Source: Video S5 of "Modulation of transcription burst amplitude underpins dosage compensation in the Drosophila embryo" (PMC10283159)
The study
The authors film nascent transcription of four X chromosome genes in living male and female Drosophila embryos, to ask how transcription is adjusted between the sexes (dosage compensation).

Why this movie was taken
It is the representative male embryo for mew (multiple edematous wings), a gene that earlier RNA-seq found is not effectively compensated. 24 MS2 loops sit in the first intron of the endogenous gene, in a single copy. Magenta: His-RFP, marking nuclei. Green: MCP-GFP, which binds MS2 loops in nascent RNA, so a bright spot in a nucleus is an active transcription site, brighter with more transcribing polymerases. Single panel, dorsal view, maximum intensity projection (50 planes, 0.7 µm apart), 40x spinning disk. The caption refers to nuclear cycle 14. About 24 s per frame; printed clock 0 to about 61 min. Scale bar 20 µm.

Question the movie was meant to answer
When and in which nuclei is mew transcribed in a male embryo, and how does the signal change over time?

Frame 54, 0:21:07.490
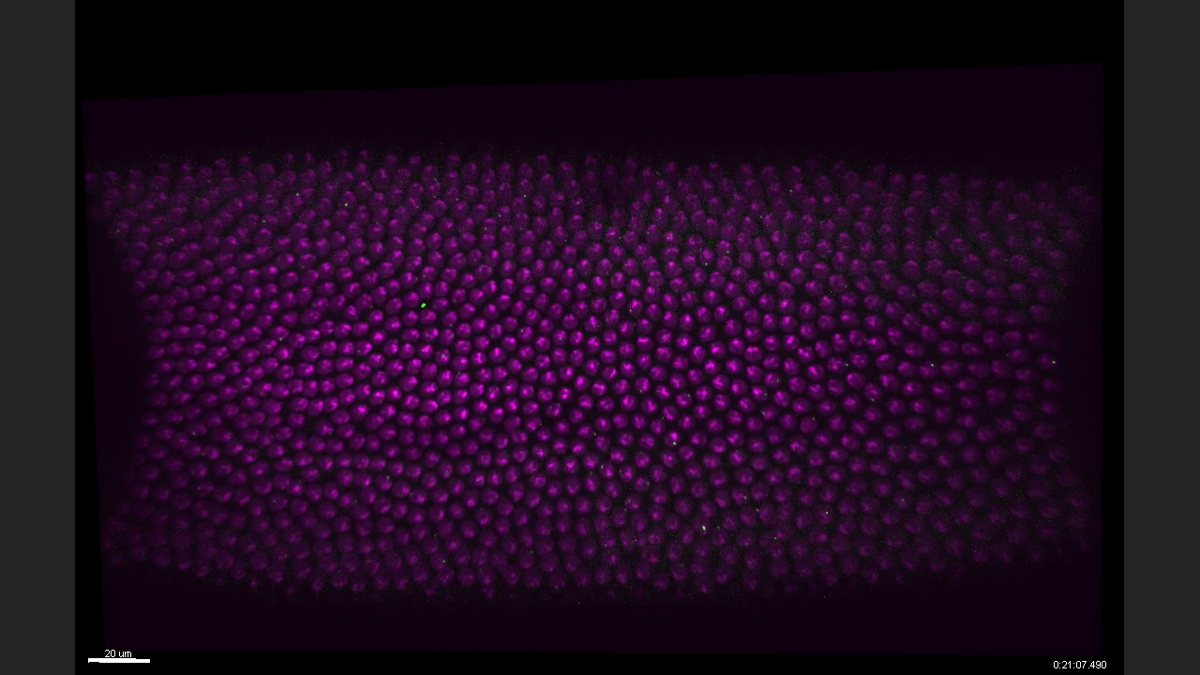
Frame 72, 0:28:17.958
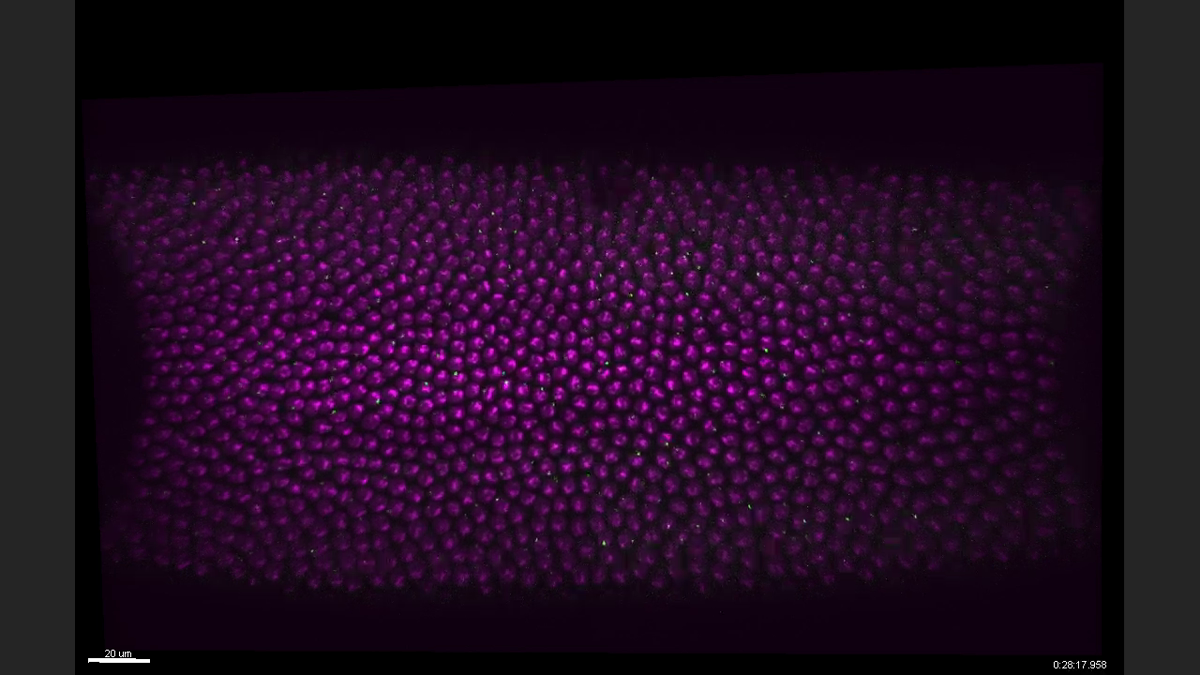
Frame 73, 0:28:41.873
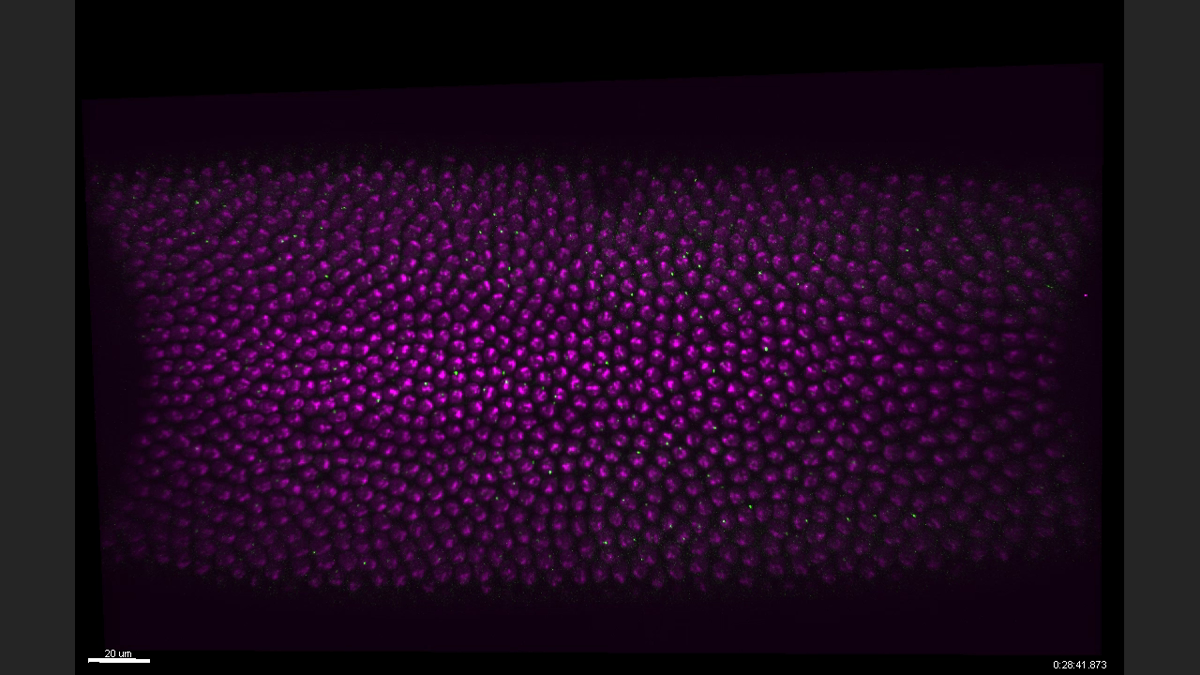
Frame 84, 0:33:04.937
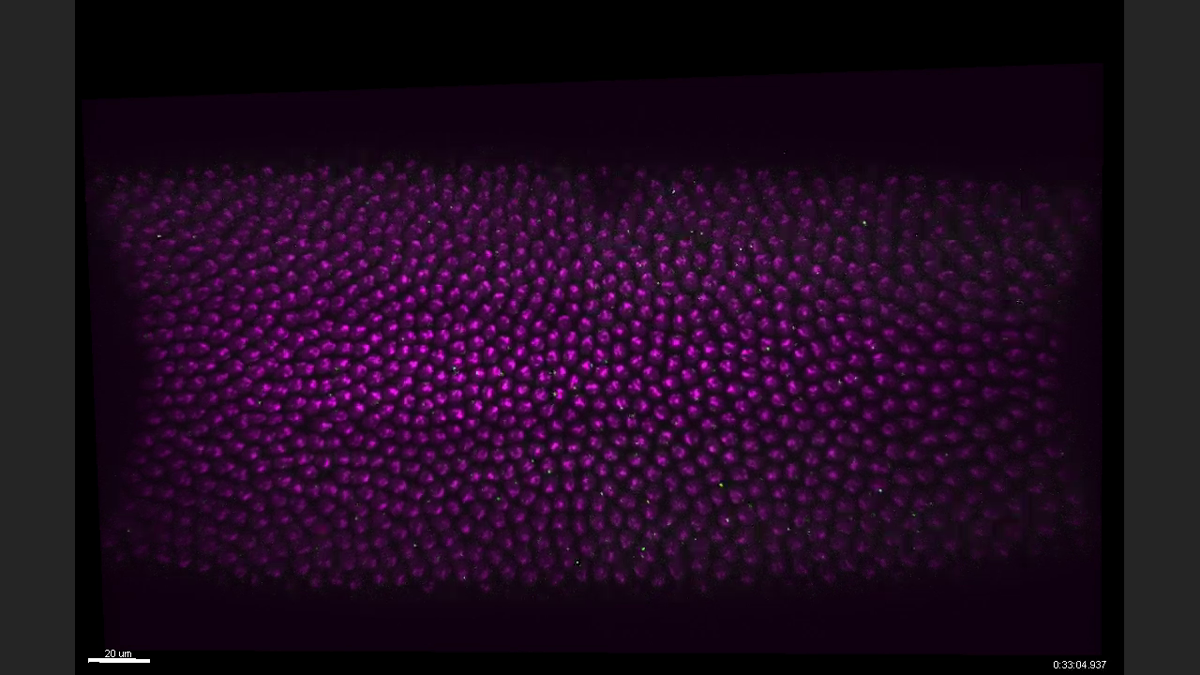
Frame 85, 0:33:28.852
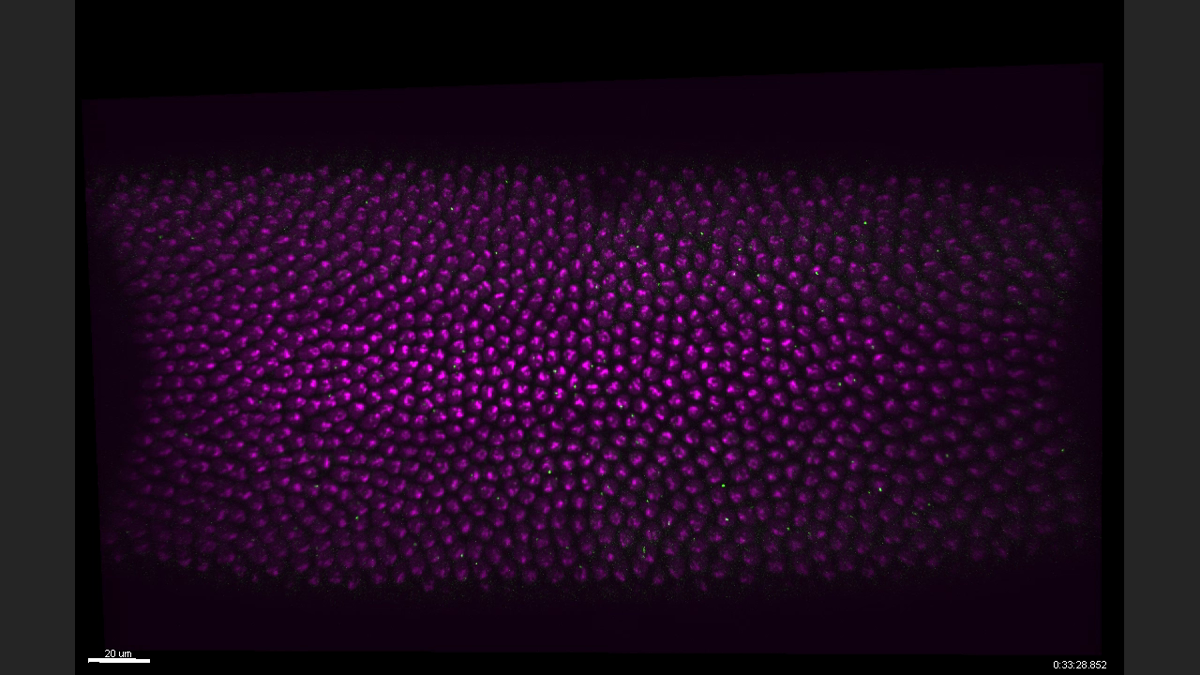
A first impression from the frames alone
Mew fires in two bouts separated by a lull within one undivided cycle 14 interphase. Frames: the share of nuclei with an MCP-GFP spot rises to about 24% at frame 73. It falls to about 9% at frames 97 and 109, recovers to about 16% at frame 133 and halves by frame 145. No nuclei divide in between, so mitotic silencing cannot cause the dip. A signal that recovers argues against bleaching. Inference: an early, broad activator or enhancer may give way to a later, patterned one, or a transient repressor may act during mid cellularization. The background only says mew is poorly compensated, so two phases would matter for sex comparison: compensation could differ between bouts, and one pooled measurement would hide it.

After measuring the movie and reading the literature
Known two-peak transcription of the fly gene mew
In this one fly embryo the gene mew switches on, quiets down and partly switches on again without any cell division in between; this is real, but the authors already state and plot these two peaks.

What this material cannot test comes first: the cause of the lull, the sex of the embryo and compensation in each phase. What it can test is whether mew comes on, fades and returns in one interphase, and it does.

In nine frames of matched compression quality, the share of about 1,036 nuclei with an MCP-GFP spot goes from 5.5% (frame 49) to 23.8% (73), down to 9.1% and 9.8% (97, 109), back to 17.1% (133) and down to 8.9% (145). The shape holds at 3 of 3 thresholds and in summed signal. Nuclear number, background green and nuclear sharpness are steady through the dip, so division, bleaching and focus do not explain it. Against this, weak spots counted in every frame follow a 12-frame compression sawtooth that hides the lull. Recovery is also incomplete in space: 5 of 7 column bands rise again.

Nuclei enter cycle 14 at about 4 min, so the peaks fall at about 25 and 48 min of the cycle.

At matched frames sog shows one rise and fall, and both hnt movies one late rise. The second mew movie, mmc6, has a strong first peak; its second rise is weak at the strict threshold (3.4 to 6.6%) and absent in summed signal.

None of this is new. The paper says 'there are two peaks of transcription, with the second peak particularly evident in female embryos', and Figure 2K-L shows it. I found no separate analysis of compensation per peak in the passages read.

A likely labelling correction is more useful. Files mmc2 to mmc9 fit Videos S1 to S8 in order, making mmc7 the female mew embryo (S6) and mmc6 the male. The contents agree, and the strong second peak here is closer to the plotted females. This is inference, about 85%.

Why mew pauses is untested. A late-acting factor is plausible; Odd-paired gives such an input at a sog enhancer, but nothing ties it to mew. Linked nuclei were active in both bouts more often than independence predicts (15.3% against 10.5%), which a shared broad domain could explain. It does not support two separate sets of nuclei.

What remains undescribed in what I read is the final fall after about 49 min and a weaker midline recovery, in one embryo with uneven tiles. Figures 1, 3 and S2, which show the mew construct and dwell times, were read by legend only. Confirmed, already in the source paper, low interest.

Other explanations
1. Focus, bleaching or MCP depletion: at most 2%. Green median and nuclear sharpness are flat through the dip and signal recovers.
2. Compression artefact: at most 2%. It is strong in this file and hides the lull at low threshold over all frames, but the nine matched frames show the peaks at 3 of 3 thresholds.
3. Mitotic silencing: excluded for this embryo; detected nuclei stay at 1,021-1,070.
4. Stochastic bursting with no population phase: unlikely (2%). About 1,000 nuclei were counted together and the paper's replicates show the same.
5. For the cause, all inference and none tested: (a) early broad activators, then a later enhancer or late factor, about 60%; Odd-paired gives a late nc14 input to sog_Distal, but nothing ties it to mew. (b) Transient repression, about 20%. (c) Changed polymerase or splicing timing at an intronic reporter, about 20%.
6. A spatially distinct second bout: weak. Rows 260-330 and 470-540 reach 0.37 and 0.33 (bout 1: 0.42 and 0.33), rows 330-470 recover less (0.54 to 0.31, 0.40 to 0.20). But the top row also recovers less (0.44 to 0.27), and tiles of unequal brightness and depth limit this.

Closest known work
PMC10283159 (source, opened): the same finding, gene and data. Left over: no mechanism in the passages read, and nothing plotted past 50 min.
PMC7417190 (opened, passages): sog_Distal reporter needs Odd-paired for late nc14 expression; same idea of a separate late input, different gene, nothing on mew in the passages returned.
PMC3035605 (opened, searched for mew; the passages returned did not show mew data): early partial X compensation by RNA-seq.
PMC10025449 (opened, no match for mew or two waves).
PMC4933369 (opened, searched for mew; no relevant passage).
PMC11381920 (abstract only): BMP signal broad, then narrow 20-30 min later; a possible input, not linked to mew.

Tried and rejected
- First detector run gave no output; a lighter one was used. Its nuclear counts were wrong because grey margins gave false maxima; fixed in a check.
- All-frame counts at threshold 12 rejected: the 12-frame sawtooth hides the lull.
- Spots per nucleus as a sex test rejected: only one-copy embryos were analysed.
- Threshold 12 in mmc6 is swamped by background (about 25% at f37-43, before the rise), so threshold 25 was used; summed signal there, at threshold 12, shows no second rise.
- A separate spatial program for bout 2 was not established.
- Not run: raw-stack tracking, PCR sexing, enhancer deletion, male/female ratio per bout.

